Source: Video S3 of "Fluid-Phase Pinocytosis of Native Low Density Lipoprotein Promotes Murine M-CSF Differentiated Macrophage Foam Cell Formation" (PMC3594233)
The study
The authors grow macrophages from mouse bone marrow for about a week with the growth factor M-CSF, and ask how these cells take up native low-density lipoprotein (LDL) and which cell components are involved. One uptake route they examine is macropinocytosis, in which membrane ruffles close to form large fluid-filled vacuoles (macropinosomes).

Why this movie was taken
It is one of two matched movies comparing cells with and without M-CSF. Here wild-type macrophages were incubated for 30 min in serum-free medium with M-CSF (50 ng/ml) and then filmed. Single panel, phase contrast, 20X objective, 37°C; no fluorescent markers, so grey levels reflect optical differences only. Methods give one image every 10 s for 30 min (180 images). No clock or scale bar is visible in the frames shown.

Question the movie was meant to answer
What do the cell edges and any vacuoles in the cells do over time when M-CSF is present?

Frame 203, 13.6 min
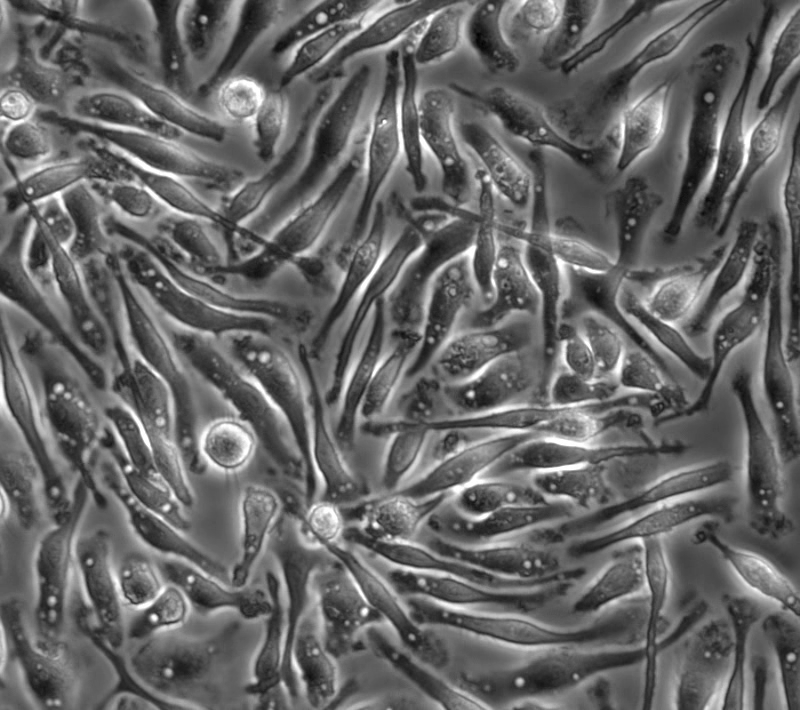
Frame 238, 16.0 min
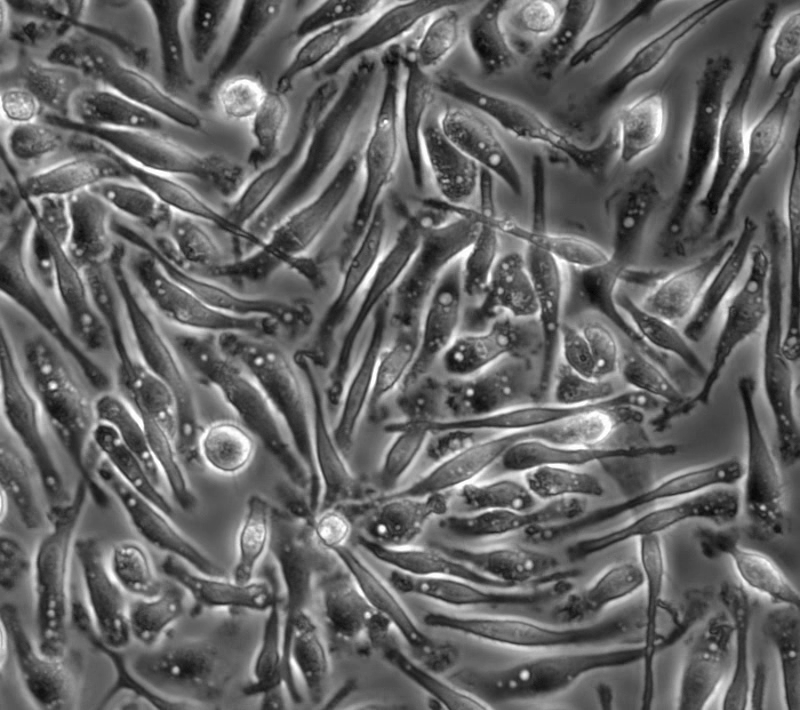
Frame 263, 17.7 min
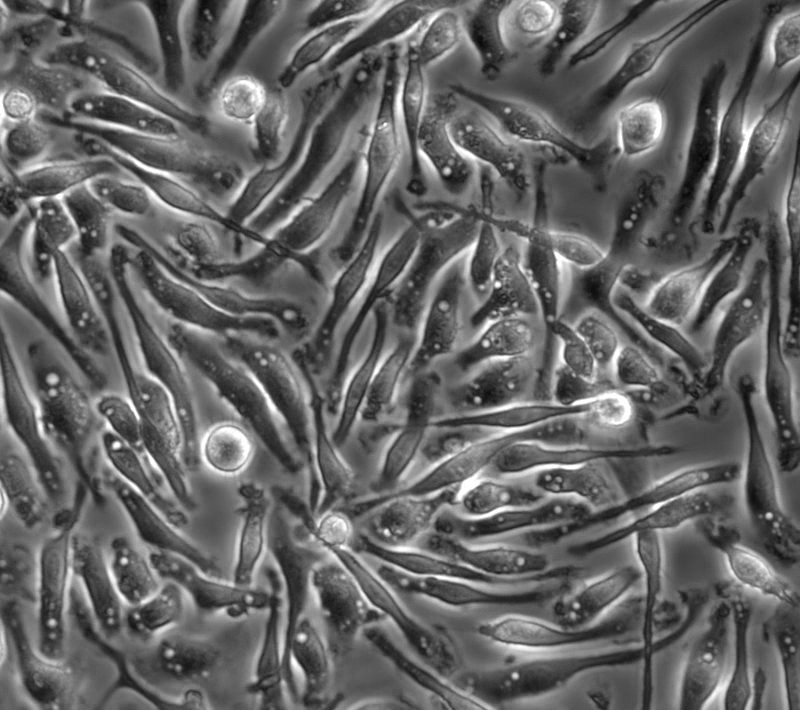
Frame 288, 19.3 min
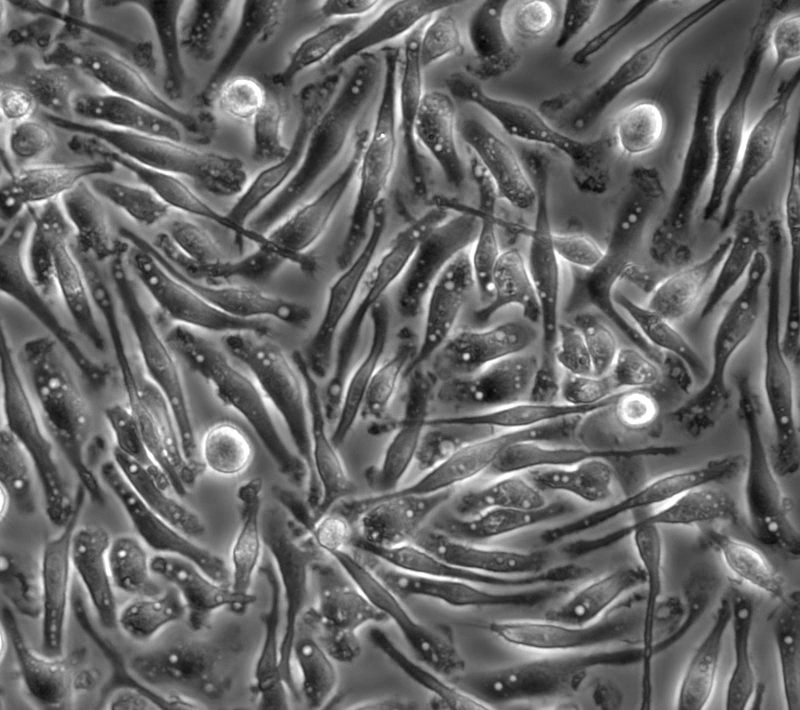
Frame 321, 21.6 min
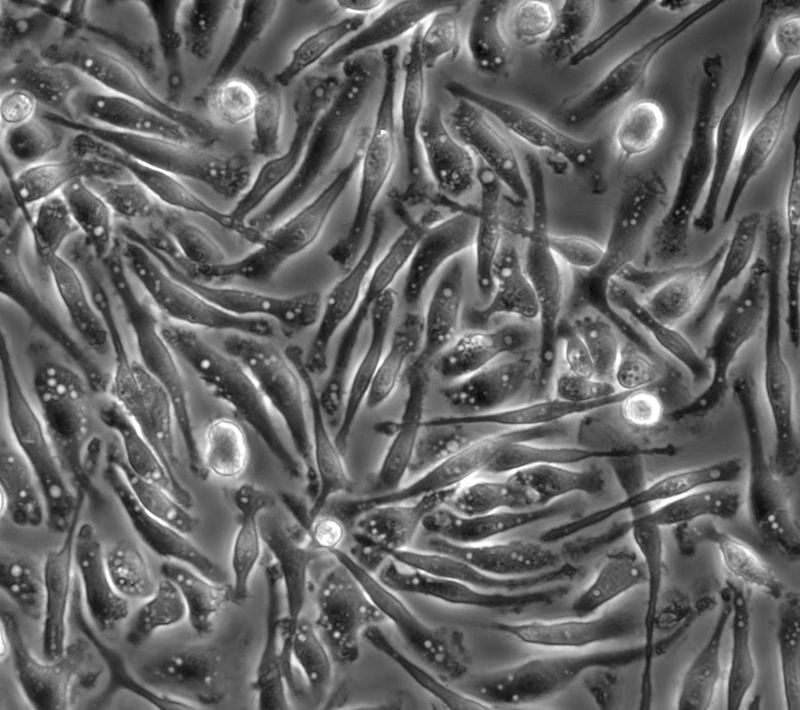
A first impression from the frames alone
A macrophage slides across its perpendicular neighbours and ends with a broad thin lamella against a rounded cell. Seen: the body of the slender cell starts near the lower edge of the close-up and moves up along its own shaft during the first half. A faint quadrilateral veil fills the gap above it at about 12.8-18 min. From about 18.8 min, and clearly by 24.8 min, a wide dark band runs from this cell through the two oblique cells and fans out into a pale sheet touching the bright rounded cell. The sheet stays there to 30 min. Inference: the cell pushes a flat leading lamella under or over its neighbours, and it may be probing or starting to engulf a detaching cell. The notes treat only the rounded cell, not the neighbour reaching it. The meeting could also be coincidence.

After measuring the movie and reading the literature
A macrophage's body slides toward its flat front
In one long, thin macrophage, the cell body slid over half an hour towards a flat sheet that was probably its own and already lay across its neighbours, while a separate rounded cell drifted next to the sheet and was not seen to be engulfed.

First, what is missing: without membrane labels, z-sections or a death marker, this movie cannot prove which cell owns the sheet, which cell lies underneath, or whether the rounded cell is dying. Everything below concerns one cell and one meeting.

A long, slender macrophage lies at right angles to a group of parallel cells. The first reader saw it slide along its shaft and later push out a lamella that reached a rounded cell. The slide is real; the order of events is different.

The cell body moves about 130 pixels along the cell's own axis, mostly between about 5 and 14 min, and leaves a thin tail. At an inferred scale this is roughly 85 um. The positions are read by eye: one automatic tracker locked on the shaft and gave only about 48 pixels, and another jumped.

A pale sheet in the gap and a fan at the slender cell's tip are visible in the first frames. Crossing cells hide the link between them, so one lamella is an inference. From about 13 min the sheet narrows from about 50 to 22 pixels, and its darkest grey level falls from 81 to between 42 and 55, with reversals. Earlier grey values are spoiled by a neighbour's halo, and halo moving away may explain part of the change. I infer that the body and its cytoplasm fill the sheet.

The rounded cell moves about 100 pixels to the right while the sheet's right edge stays still until at least frame 270. No cup or uptake is seen. It may be mitotic, since another rounded cell in the field divides, but it does not divide before the movie ends. Part of the pale sheet beside it may be its own lamella.

Drift is about 2 pixels, brightness is steady, and 450 frames contain 180 unique images.

The full event was found in none of three other movies, in selected crops; overlapping cells occur in all three. Whole-field correlation after 440 frames is 0.73 in one movie without M-CSF and 0.19-0.44 in three with it, but density, ruffling and vacuoles differ, so an M-CSF cause for this event is untested.

The source passages and Figs 1, 4 and 7 concern macropinocytosis. The nearest opened paper tracks M-CSF-stimulated macrophage migration; only this single crossing example is left as new.

Conclusion: ordinary crawling towards a lamella already laid across neighbours (about 75%), with a probably incidental meeting. Engulfment is unlikely (about 5%). Interest is low.

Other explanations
1) Probing or early engulfment of a dying cell, ~5%. For: contact from about frame 250 to the end. Against: a sheet was there first, its edge was static, and no cup forms in ~13 min. Death was not tested, and no engulfment elsewhere served as positive control. In the one other rounded cell examined, a neighbour's front also came close at about frames 280-360; that cell divided and was not engulfed.
2) The upper pale sheet is wholly or partly the rounding cell's own lamella or another neighbour's, ~35%, compatible with body sliding. For: a rounded left lobe at x~580-590 emerges from frame ~268-280 as the bright cell moves right. Against: a sheet with a fixed right edge was there at frames 190-236, in line with the fan below.
3) The early veil belongs to a different cell from the slender one, ~15%. For: the oblique cells hide the link. Against: veil, band and shaft line up later.
4) The rounded cell is mitotic, ~50%, independent of the rest. For: the cell at about (225,510) divides. Against: no division by frame 450, and another round cell re-flattens undivided in the overview.
5) Halo or focus artefact for the whole event, <3%.

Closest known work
Nearest: PMC3562318 (opened in part). Same: mouse bone-marrow macrophages stimulated with CSF-1 (M-CSF) spread and migrate; WT mean speed 0.71 um/min. Differs: population tracks of whole cells, no crossing of neighbours. Left as new: one example of a body sliding towards a sheet that spans neighbours.
PMC11687909 (opened in part): elongated bone-marrow macrophages reach farthest and persist most; overlapping cells appear only as a mixed cluster.
PMC4848558 (opened in part): human monocyte protrusions and Rho-dependent tail retraction; no crowded macrophages.
PMC4398973 (abstract only): fly hemocytes repel on contact, a contrasting outcome.
PMC5505699 (abstract only): mitotic epithelial cells taken up by neighbours; no uptake here.
No paper with this exact event was found in title and abstract searches. My first report named PMC5705699, which no search returned; it is withdrawn.

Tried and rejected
Template tracking locked on the shaft; an edge score jumped. Body positions are eye readings. Grey minima before frame 178 were rejected because the minimum sat on the window edge or under halo. Grey values at cell crossings could not decide layer order. Two scripts failed on import or memory. No uptake cup was found, without a positive control. Crops of S1, S4 and S5 gave no matching meeting.

